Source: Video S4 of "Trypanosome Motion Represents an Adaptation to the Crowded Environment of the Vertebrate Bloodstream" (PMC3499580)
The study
The authors use high-speed microscopy, micro-pillar arrays and computer simulation to study how bloodstream-form Trypanosoma brucei brucei (wild type, strain 427) swims in different surroundings.

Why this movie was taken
To follow the flagellum relative to the cell body in freely swimming cells. Live cells carry a fluorescent dye over their whole surface (Atto488-NHS for the cell in C; the dye in A and B is not stated). The flagellum leaves the flagellar pocket, runs attached along the body and is free at the anterior end. A and B: swimming cells in grey. C: a cell in yellow false colour, recorded at 400 frames per second with no pillars present. D: the same recording over a projection of all its time points. E: that projection with drawn, not filmed, circles and erythrocytes to scale. Arrows, numbers, measurements and text were added by the authors. No clock; playback speed not stated.

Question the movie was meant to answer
How do the flagellum and cell body move as the cell swims, and what path does the cell trace compared with the size of blood cells?

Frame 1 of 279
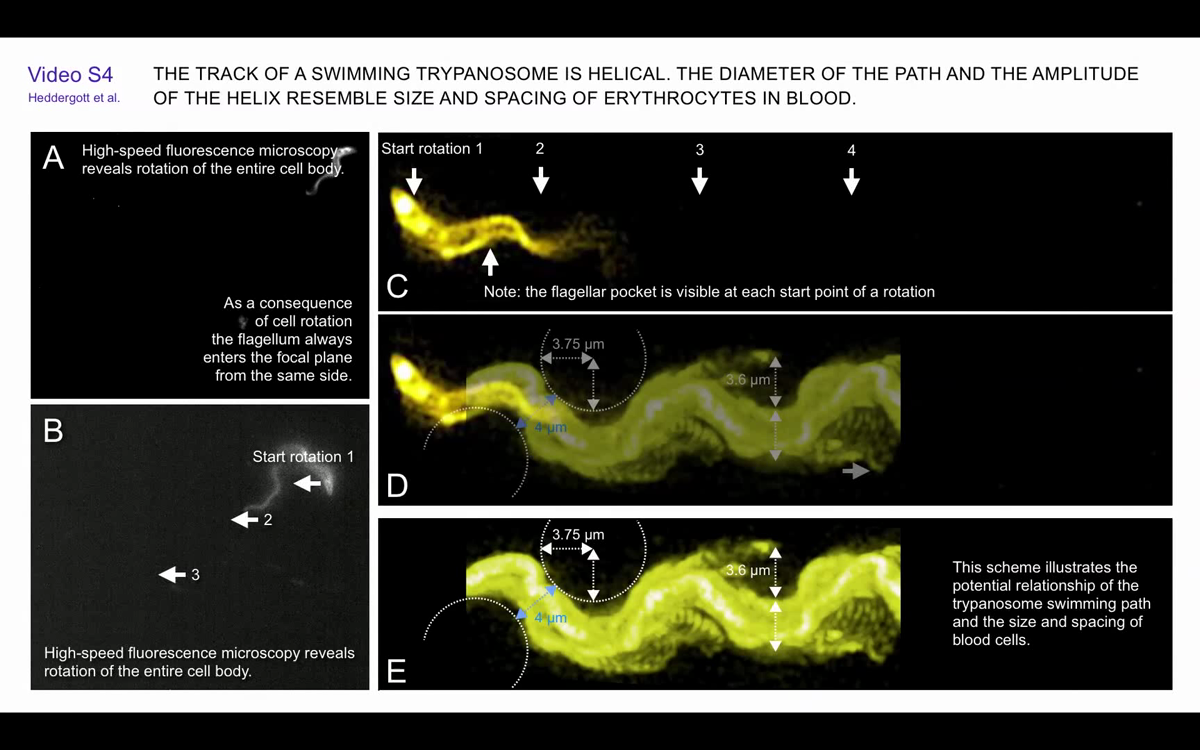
The organism is a bloodstream-form *Trypanosoma brucei*, a slender parasite driven by one flagellum. The flagellum emerges from the flagellar pocket near the posterior end, runs attached along the body and ends free at the anterior tip. Other work shows that it wraps about half a turn around the body (PMC4288712) and that its axoneme, braced by a paraflagellar rod, normally beats from tip to base, so the cell swims flagellum-first. Because the flagellum winds around a flexible, microtubule-lined body, its waves bend the body into a chiral shape that turns about its long axis as the cell swims. The NHS dye binds surface amines, probably mostly on the dense variant surface glycoprotein coat, so it outlines body and flagellum together. The experiment asks whether the whole cell rotates, using the pocket and flagellum as landmarks, and how its path compares with blood cells.

In C, the cell is at the authors' first rotation mark, its broad, bright posterior behind and its body already bent into a wave. The intense posterior spot is probably the pocket. Two bright margins flank a dimmer interior, as expected of surface label; the brighter, lower one is probably the attached flagellum. The anterior fades, likely out of focus or moving too fast. One frame cannot show rotation or direction; the sinuous track in D and E is the finished projection, with 3.75 µm radii matching erythrocyte-sized circles.

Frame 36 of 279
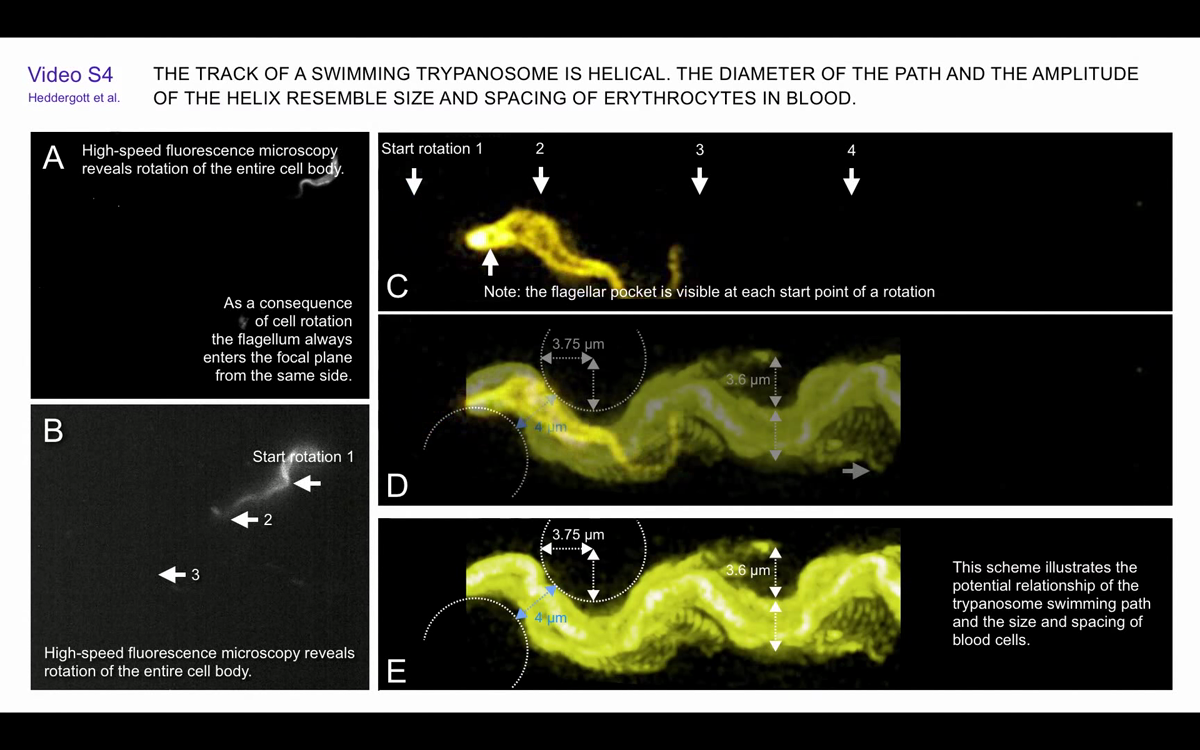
The parasite is swimming flagellum-first: in C its posterior has advanced roughly 5 µm by the drawn scale, following the region its front occupied earlier. The main body bend moves forward much less, so it now lies closer to the rear. Smaller bends meanwhile start near the flagellar tip and run rearward, about three in this interval, which is tip-to-base beating. Since these beats travel and the large body bend hardly does, the large bend is probably part of the cell's helical shape, through which the cell threads as it turns, and not the beat itself.

The posterior spot fades into a diffuse haze, then sharpens and brightens again as the two body margins shift. That is what an off-axis pocket would do if it were carried around the cell's axis, out of focus and back; a vertical wobble alone could look similar.

Ahead, the thin anterior curves sharply into a hook, traced whole in D but cut by C's lower edge. The free flagellum probably bends more there because less body resists it. In B, only the anterior passes mark 2; the bright rear is still near mark 1.

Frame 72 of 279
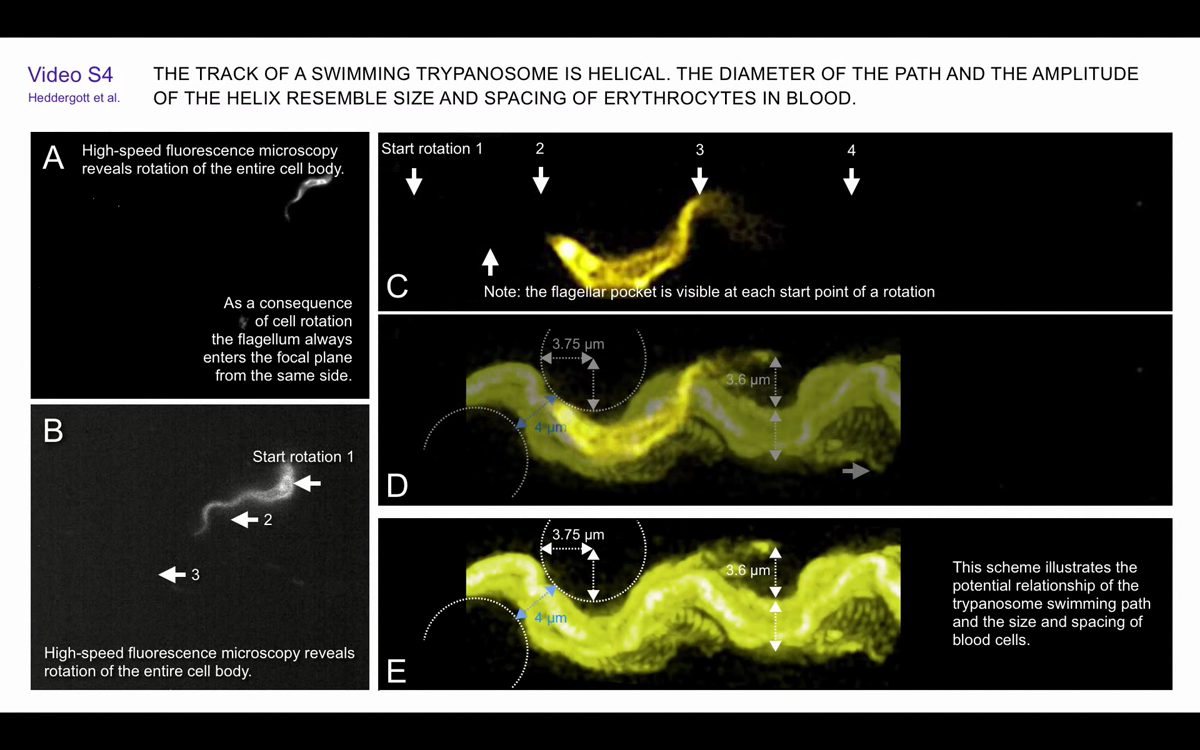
The parasite is threading its body through the curve its front end made earlier. In C the posterior advances another 6 µm or so, passing mark 2 about halfway through the interval and then descending from one crest of the track toward the next trough. Meanwhile the body's main bend stays almost where it was, so it sits progressively nearer the rear. This is how a corkscrew advances: if a helical body moves forward about one pitch per turn, its bends stay in place while the cell passes through them.

The flagellar beat is separate and faster. Bends arch at the thin anterior, run rearward even relative to the surroundings, and flatten as they reach the body, which supports tip-to-base beating. The anterior then sweeps up and curves over near mark 3. At one point a blurred stretch separates the body from a sharp tip, so part of the flagellum lies out of focus, either because the beat leaves one plane or because a flat beat is being turned with the cell.

At mark 2 the rear shows a faint tapered tip with the bright pocket patch just inside it. The patch stays bright throughout, so here its brightness does not independently show rotation.

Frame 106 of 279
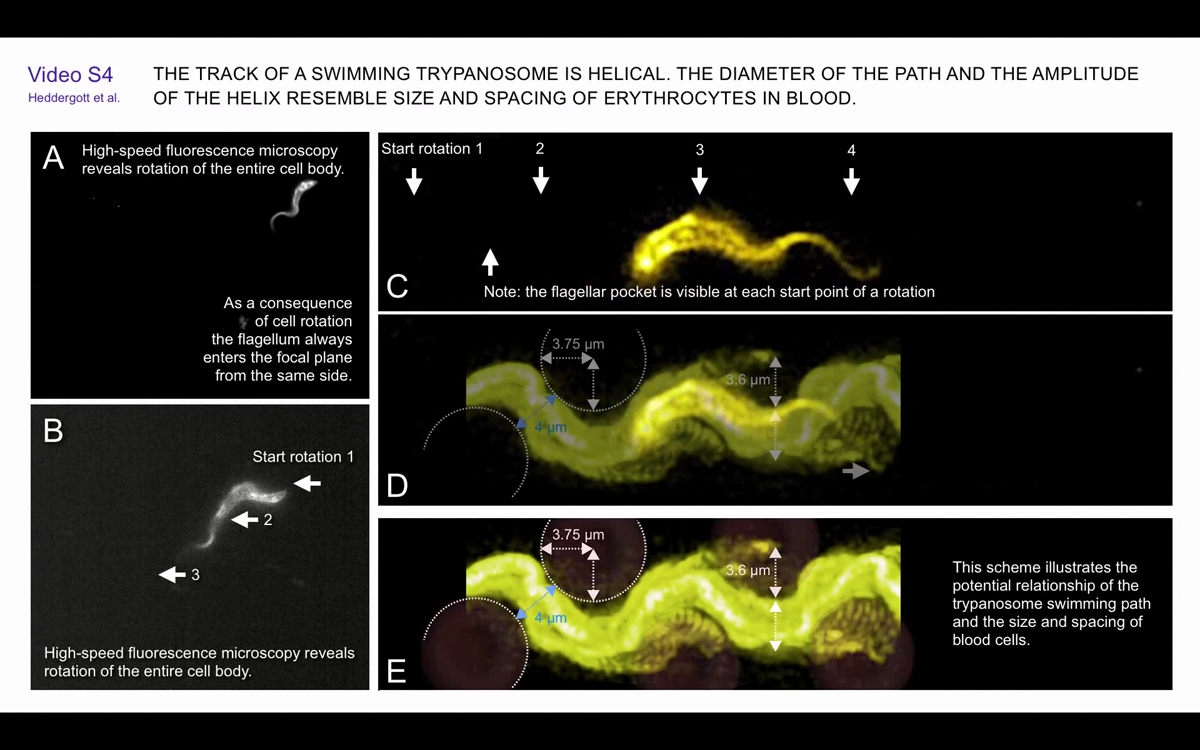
The parasite has passed a full bend off its rear end. In C the trough in the posterior body has run out at the rear, and the next crest, which stays nearly still over the track near mark 3, now occupies the rear half of the cell. The posterior has meanwhile advanced about 6 µm, pausing at the end. The nearly fixed crest again fits a helical body turning about once per track wavelength, while the flagellum completes about three beats in the same interval.

The free flagellum bends faster than the thick body. It blurs, sharpens into a nearly straight taper, then forms a hook that becomes an arch further back within moments. The stiffer, wider body probably damps these quick bends.

The probable pocket fades to haze in the trough and returns as a compact spot before mark 3. The brighter body margin, probably the attached flagellum, also changes sides: it was the lower one in the preceding trough and is the upper one for most of this interval. Together these favour whole-cell rotation over random wobble, although regular vertical bending could change focus and bent edges can look brighter on their outer side.

In B the body bends sharply and the rear is leaving mark 1. The erythrocytes appearing in E are drawn, so they show scale, not contact.

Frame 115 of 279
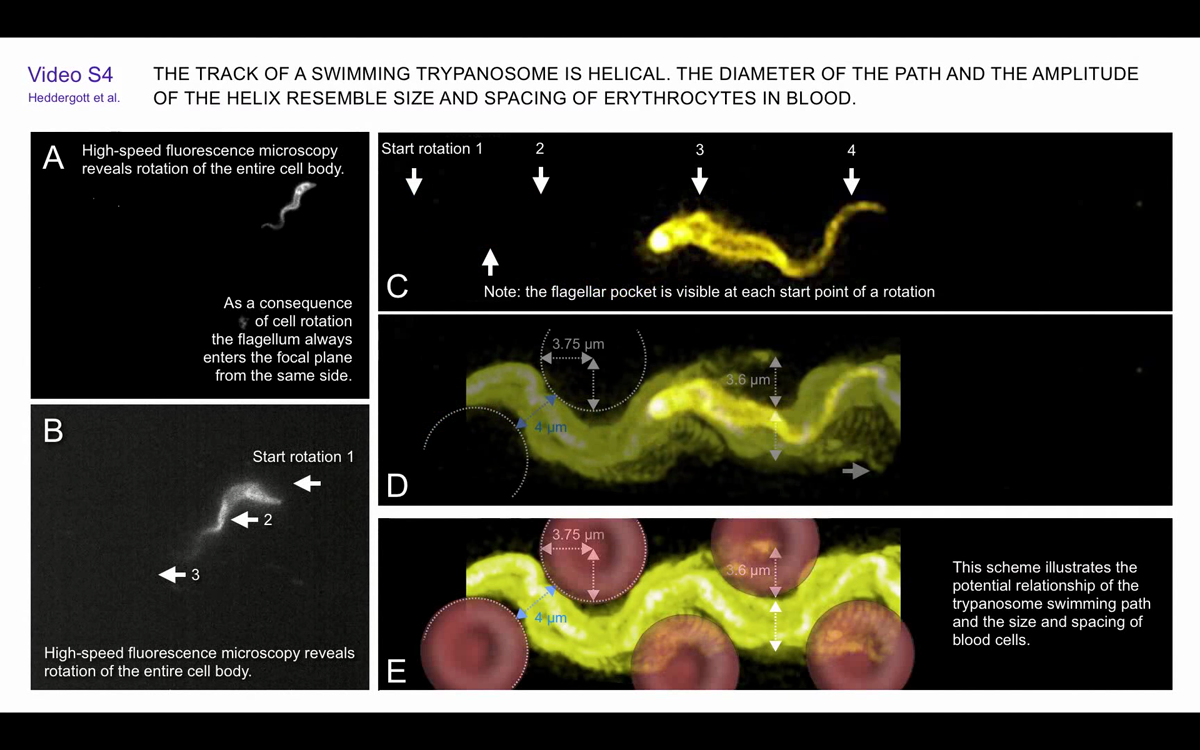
The parasite is shaping its next bend from the front: in C the free flagellum, which pointed down, swings upward through roughly 5 µm or more by the drawn scale, then its tip folds forward near mark 4. The small arch behind it moves rearward and flattens into the body, while a deeper trough forms and shifts back toward the body. Bends arising at the tip and travelling rearward again support tip-to-base beating.

The posterior advances only about 2 µm, climbing toward the crest, which stays near mark 3. The flagellum probably probes each new stretch of path first and the thicker body follows. D cannot test this by overlap, because its projection is built from this same recording and must contain every pose.

The probable pocket becomes a brighter, compact spot just before mark 3, extending the recovery seen earlier. This is compatible with rotation carrying it back into focus, but the interval is too short to show a full turn or its handedness. In B the anterior blurs toward mark 3, probably out of focus.

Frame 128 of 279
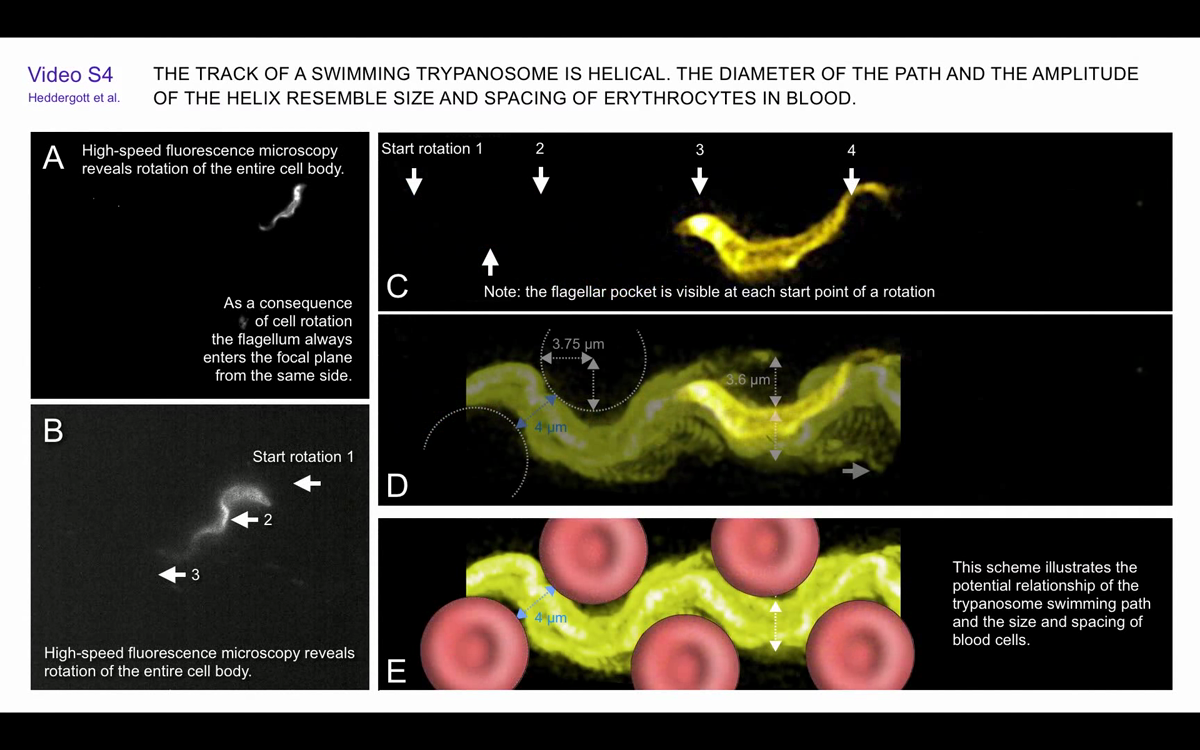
The parasite passes another bend rearward from flagellum to body. In C the trough just ahead of the body shifts back about 3 µm in a quick step, then holds its place and broadens as the thick mid-body settles into it. The arch in front straightens into a rising anterior, which blurs at the tip, sharpens, then curls over just beyond mark 4. This again supports tip-to-base beating, and shows a fast flagellar bend merging into the slow, nearly fixed bend of the body.

The posterior gains only about 2 µm, reaching the nearly fixed crest under mark 3. Its rounded, bright end gives way to a tapered tip with the brightest patch slightly inside, as if a tilted rear had turned into the focal plane. The pocket is subterminal, so that patch is the better candidate; the earlier compact spot may partly have been the foreshortened posterior. The same pose appeared at mark 2, about 11.5 µm and six flagellar beats earlier. That recurrence matches the authors' third rotation start and suggests several beats per turn, though tilt and rotation remain hard to separate here.

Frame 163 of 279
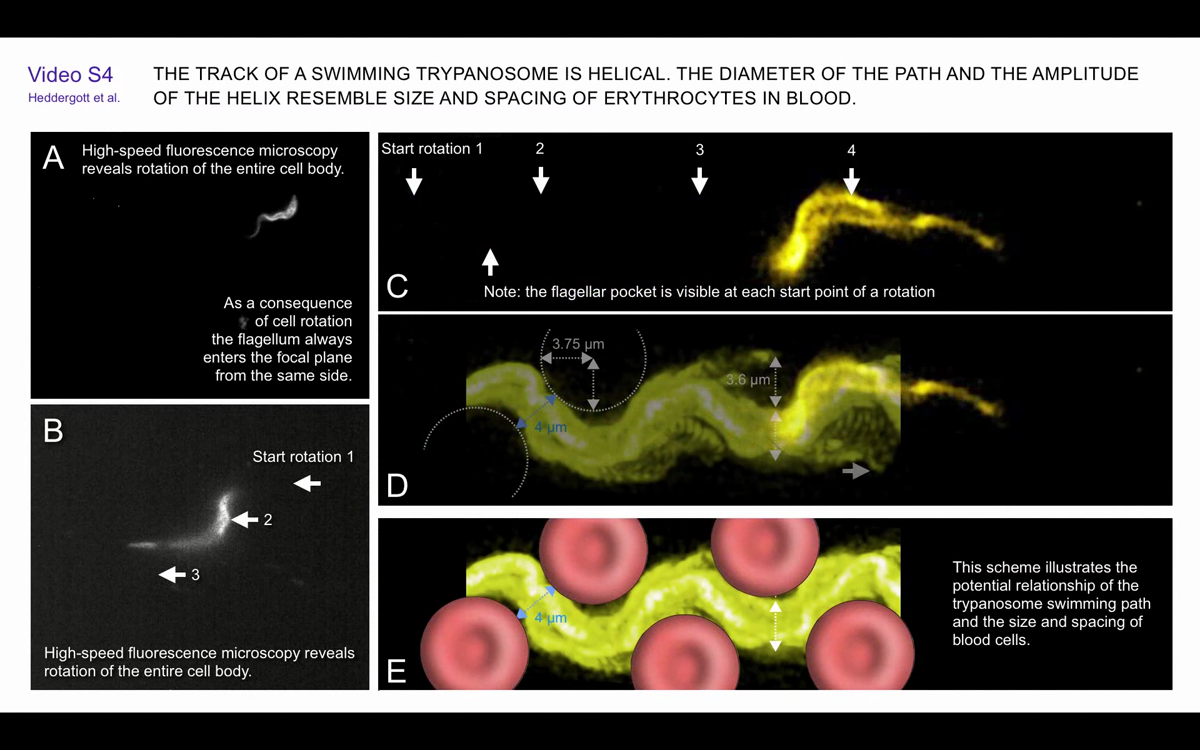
The parasite is passing a second full bend off its rear. In C the posterior advances about 7 µm, from the crest at mark 3 into the next trough, along the path the mid-body had followed. The trough runs out behind it, while a crest forms near mark 4 and broadens as the thick body enters.

The free flagellum makes about three more beats: its tip blurs upward, reappears as a downward hook, then becomes a sharp tip separated from the body by a faint stretch, which shifts rearward before the gap closes. Part of each wave therefore leaves the focal plane. Detached-bodied *T. brucei* cells of another life stage keep a planar beat that simply turns with the cell (PMC5308837), so a turning beat plane could explain this without an intrinsically three-dimensional beat.

The bright posterior patch lasts partway down the slope, fades to haze in the trough and only partly recovers. The brighter body margin, probably the attached flagellum, is again the upper one while the body arches over the crest. Both repeat the preceding trough, so posterior depth and flagellum side seem tied to position along the track. Whole-cell rotation on a helical path would explain that, though a regular vertical wave remains possible.

In B the rear nears mark 2, while the anterior straightens past mark 3.

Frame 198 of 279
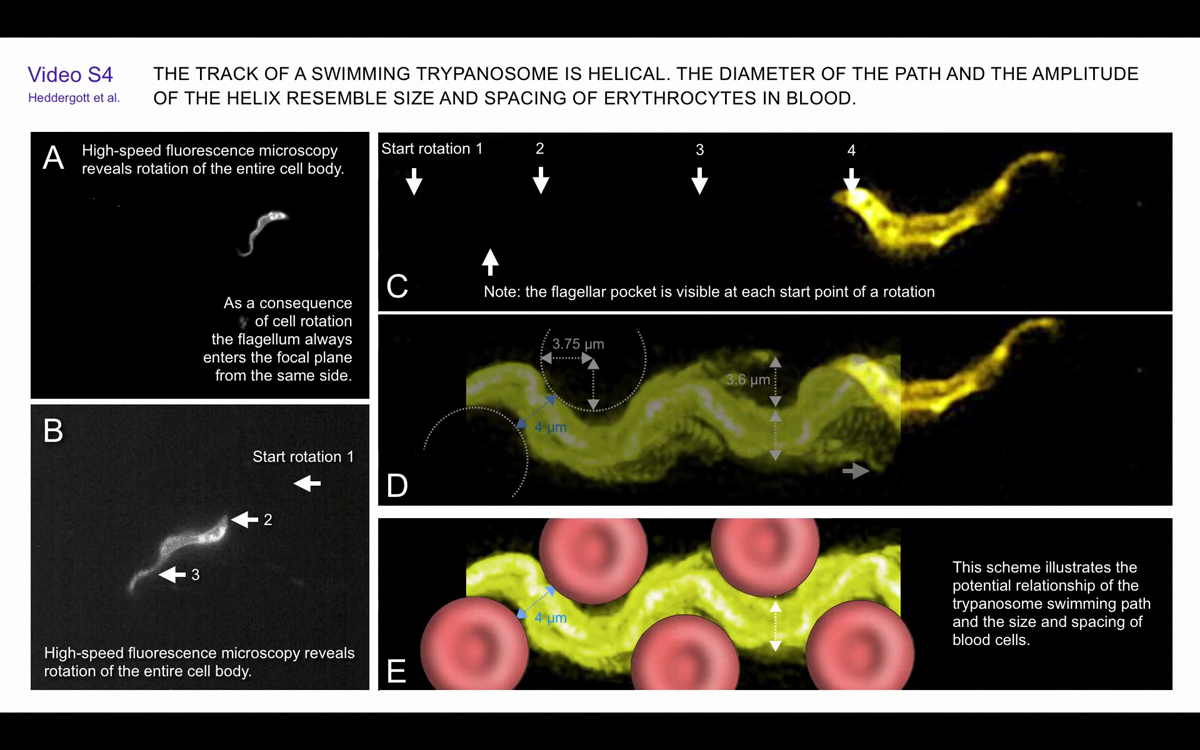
The parasite completes the cycle between the authors' third and fourth rotation marks. In C its posterior climbs about 6 µm out of the trough to the crest under mark 4, which stays nearly still while the cell threads through it. The probable pocket brightens to a compact spot on the climb. At the crest, the rounded rear again becomes a tapered tip with the bright patch just inside, the same sequence seen at marks 2 and 3. With marks 3 and 4 about 11 µm apart, this recurrence favours one body rotation per track wavelength, though it does not show handedness. The flagellum beats about six times in that cycle, close to the seven or eight beats and 10 µm per turn implied by published mean rates for this life stage (PMC12136433).

The free flagellum first makes a small trough that flattens as it reaches the body. A deeper bend then forms nearer the tip, runs rearward and settles as the thick mid-body enters it. The body probably damps each beat, and beats add to or oppose the slower helical bend depending on how far the cell has turned. The tip breaks into a blur before reappearing as a curl, so the flagellum again leaves the focal plane.

In B the rear reaches mark 2.

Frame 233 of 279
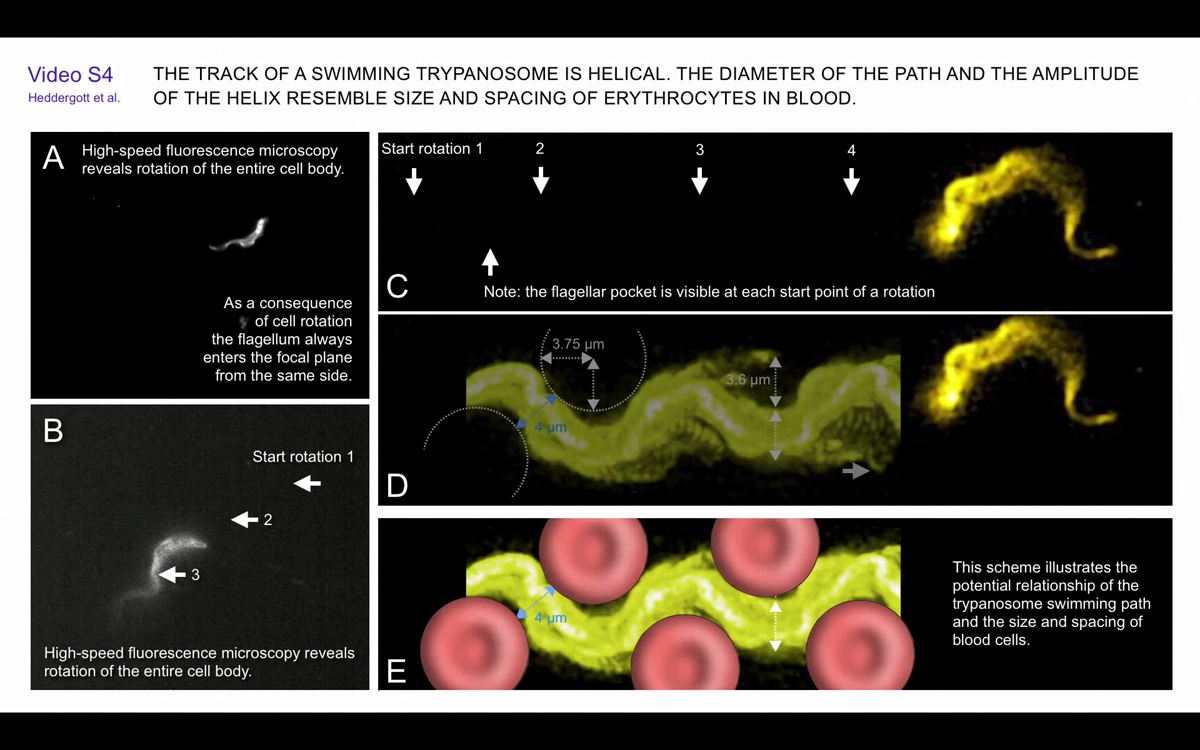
The parasite begins another turn of its path with nearly the same sequence as one cycle earlier. In C the posterior advances about 7 µm past mark 4 and down into the next trough, which runs out behind it, while a new crest takes shape in the body ahead. This crest is taller than the earlier ones, so the cycles are similar but not identical.

The free flagellum first makes a small arch that shifts rearward and flattens. The anterior then blurs upward, and its tip reappears as a sharp spot beyond a faint stretch, sweeps down and curves forward into a hook. In both cycles the tip regains focus as it descends. A's caption claims that the flagellum always enters the focal plane from the same side because the cell rotates in one sense; this repeat agrees, but two cycles in another cell are thin evidence.

The probable pocket stays bright down the slope, fades to haze in the trough, then partly recovers. This third repeat further favours whole-cell rotation locked to the helical path, with fades roughly one track wavelength apart. Which side lies nearer the lens, and thus handedness, remains unresolved.

In B the rear leaves mark 2 as the body arches around mark 3.

